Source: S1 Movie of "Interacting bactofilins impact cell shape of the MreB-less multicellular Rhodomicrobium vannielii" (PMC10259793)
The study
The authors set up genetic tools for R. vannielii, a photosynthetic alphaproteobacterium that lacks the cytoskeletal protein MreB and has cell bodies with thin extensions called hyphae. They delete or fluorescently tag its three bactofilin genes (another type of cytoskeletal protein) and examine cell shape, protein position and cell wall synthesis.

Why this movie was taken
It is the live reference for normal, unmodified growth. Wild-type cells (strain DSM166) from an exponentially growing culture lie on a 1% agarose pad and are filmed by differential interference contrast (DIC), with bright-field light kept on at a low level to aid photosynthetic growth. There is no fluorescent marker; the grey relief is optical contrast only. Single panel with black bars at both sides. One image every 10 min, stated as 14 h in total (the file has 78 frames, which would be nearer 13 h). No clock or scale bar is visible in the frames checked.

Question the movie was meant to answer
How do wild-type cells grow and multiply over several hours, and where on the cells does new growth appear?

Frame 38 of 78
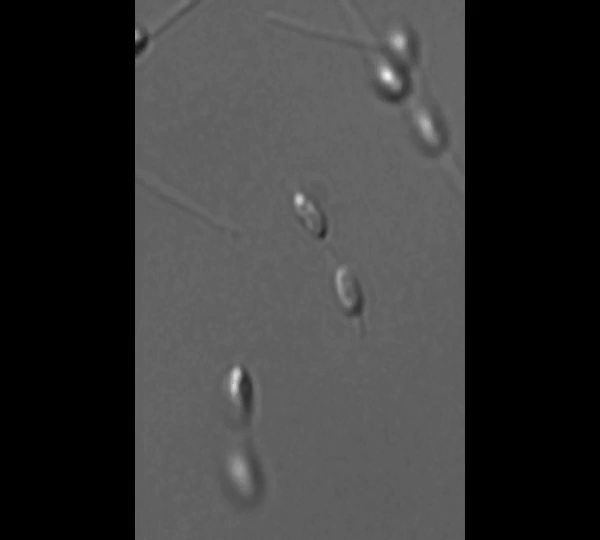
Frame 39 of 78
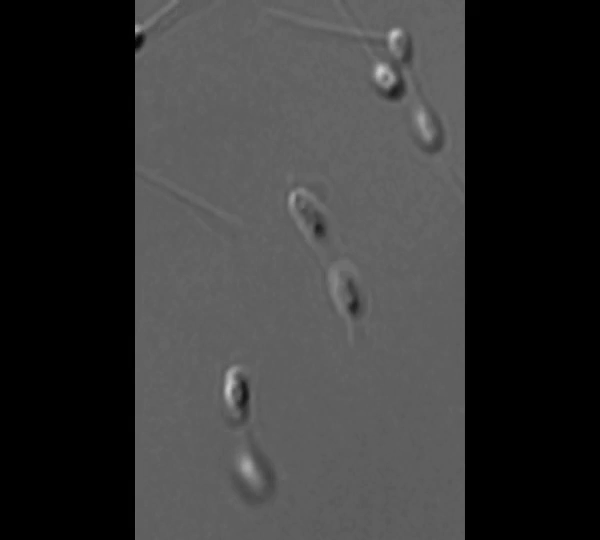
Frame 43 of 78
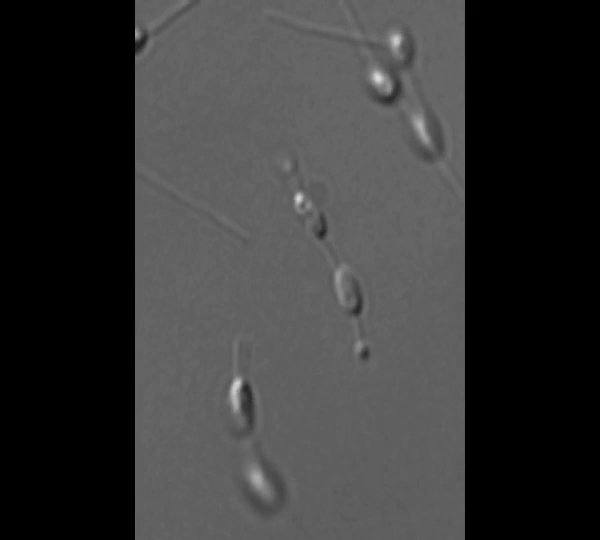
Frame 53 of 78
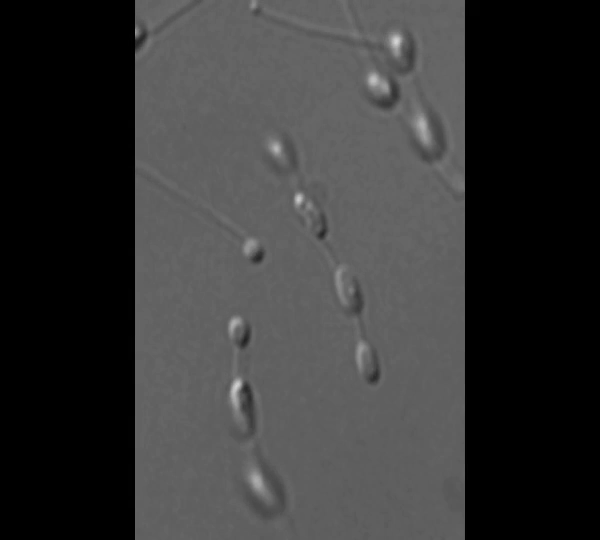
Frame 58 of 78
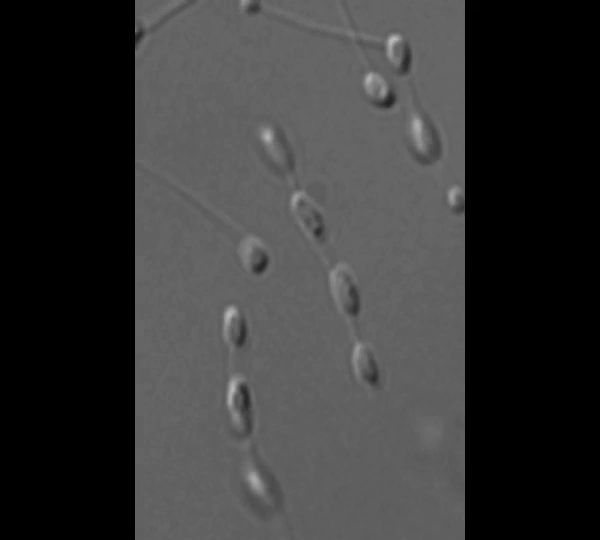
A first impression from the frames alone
A parent opens its next growth site at about the same time as its still-attached offspring starts its first hypha. Frames: this pairing recurs. The first daughter's hypha appears at about frame 36 and the mother's second hypha at 38-39. The granddaughter's hypha and the daughter's side branch both appear at about 59-60. The mother's second bud and the mother's own side branch both start at about 64-66. The compact cell's newer bud shows a thread at its free pole as the spur beside the compact cell appears, at about 66. Inference: one hidden event, such as closing of the connecting hypha, chromosome segregation or completed separation of cytoplasm, may release both cells into a new cycle at once, so the chain would work like binary division without physical separation. It would also mean that the attached daughter has no extra delay relative to its parent. Established knowledge: earlier work describes plug formation in the hypha leading to a mature offspring, but this movie shows no plug. The notes mention one simultaneous restart; the repeated pairing is the new point. There are few cases, and frames 10 min apart plus defocus blur the onset times.

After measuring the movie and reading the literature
Attached parent and daughter bacteria often restart together
In one film of a budding bacterium, the mother's next outgrowth and the still-attached daughter's first one began within about half an hour of each other in four of the five pairs that could be dated, but still images in the same paper show mothers starting much earlier, so a shared trigger is not shown.

What is missing comes first: no marker of hypha closure exists in these files, the second movie contains no restart, and onsets were not scored blind. The proposed cause is therefore untested, and the claim covers one wild-type movie only.

Rhodomicrobium vannielii buds at the tip of a thin hypha, and here daughters stay attached, so parent and offspring can be timed together. Of six pairs, four start within three frames (30 min) by eye. The first daughter's hypha appears at 36 and the mother's second at 38. The granddaughter's appears at 58 and the daughter's side branch at 59. The mother's second bud and her side branch both start at 63-65. A defocused pair, the compact cell and its first daughter, starts at about 39-41. One listed pair cannot be dated, because a drifting cell strikes the newer bud at frame 65 and its pole is then covered. One unlisted pair at the right edge appears to break the rule: the parent branches at 69-70, the daughter shows nothing until 75. A positive control shows that hyphae are visible there, but the daughter's pole lies so near the border that the exception is weak.

Automated timing is looser. Parent minus offspring is +1, +4 and +3 frames by threshold and -3.3, 0 and +2.9 by extrapolation, with no fixed order. Delays correlate between parent and offspring (r = 0.86), but this leans on one slow first cycle: shuffling gives p = 0.05 for six pairs, 0.083 for four, 0.30 without that cycle. In the second round own pairs are closer than non-own pairs (1, 0, 1, 6 frames against a median of 7); in the first round unrelated cells coincide nearly as well. Two cells that finish the same budding cycle and have similar intervals would give this without a trigger.

The paper's still images argue against an obligate link. Wild-type mothers carry a second hypha beside a tiny bud, and one has a second hypha beside a daughter with none; a complemented strain shows the same. The paper describes a plug ending a round, one daughter at a time, and hyphae and branches arising on both cells, but gives no timing in the figures opened.

In the related Hyphomonas, the mother restarts at once while the detached swarmer must first differentiate. What remains new is a small set of timings suggesting that an attached daughter need not lag its parent. Older Rhodomicrobium papers, not found in the searches, may already say so.

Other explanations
(a) One discrete event, such as hypha closure, releases both cells at once (about 15-20%). For: by-eye gaps of 0-3 frames in 4 of 5 datable pairs; r = 0.86; second-round own gaps below non-own. Against: automated gaps up to 4 frames; subset p of 0.17-0.42; weak exception R/R2; static images of mothers with a second hypha beside an immature bud: S1 Fig A panel 4 and at least two cells in S8 Fig A, and S3 Fig A (+Atet, complemented strain); also S1 Fig A panel 5, a mother's second hypha with no hypha on the grown daughter. Those static cells were not grown on this pad and some are other strains. Needed test: a plug, septum or photobleaching marker; cannot be run on these files.
(b) Chance, visibility limits and selective pairing (about 20-25%). For: thin hyphae appear only in focus; onsets cluster near focus changes; 1 of 4 listed events is not datable; scoring was unblinded. Against: hypha lengths grow steadily in pairs 1-3.
(c) Missing or spliced frames: unlikely; GD length grows continuously through 58-64.
(d) Shared environment (light, pad acclimatisation): could explain round 1, where M and K coincide; does not explain the 58-75 spread in round 2.

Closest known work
Nearest opened: PMC10259793 (source): same growth sites, plug scheme and one daughter at a time; no timing. PMC6650430 (opened, passages): Hyphomonas neptunium stalked cell enters the next cycle immediately, the detached swarmer must first shed its flagellum and form a stalk; same budding through a stalk, but offspring detach and are delayed. PMC7200025 (opened, passages): same asymmetric delay, CtrA network; no attached chains. What is left as new: measured parent and attached-offspring start times in a Rhodomicrobium chain, from 5 datable pairs. Abstract only: PMC10945521, PMC11474046, PMC2756959. Whittenbury & Dow 1977 and Dow & France (cited by the source) were not found in the searches and may already contain this timing.

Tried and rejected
Kymograph detector: failed at K top; biased at D1 branch and D2; its M extrapolation (31.3-34.0) precedes any visible hypha. Splice at 58-59 rejected. R2 rechecked with R's hypha as positive control: still no hypha before 75, but the pole is too near the border to be decisive. The left long-hypha cell has its parent outside the field; the top-right parent of R was too crowded to score. S2 gives no restart. Blind scoring, more lineages and a closure marker are needed and could not be run.

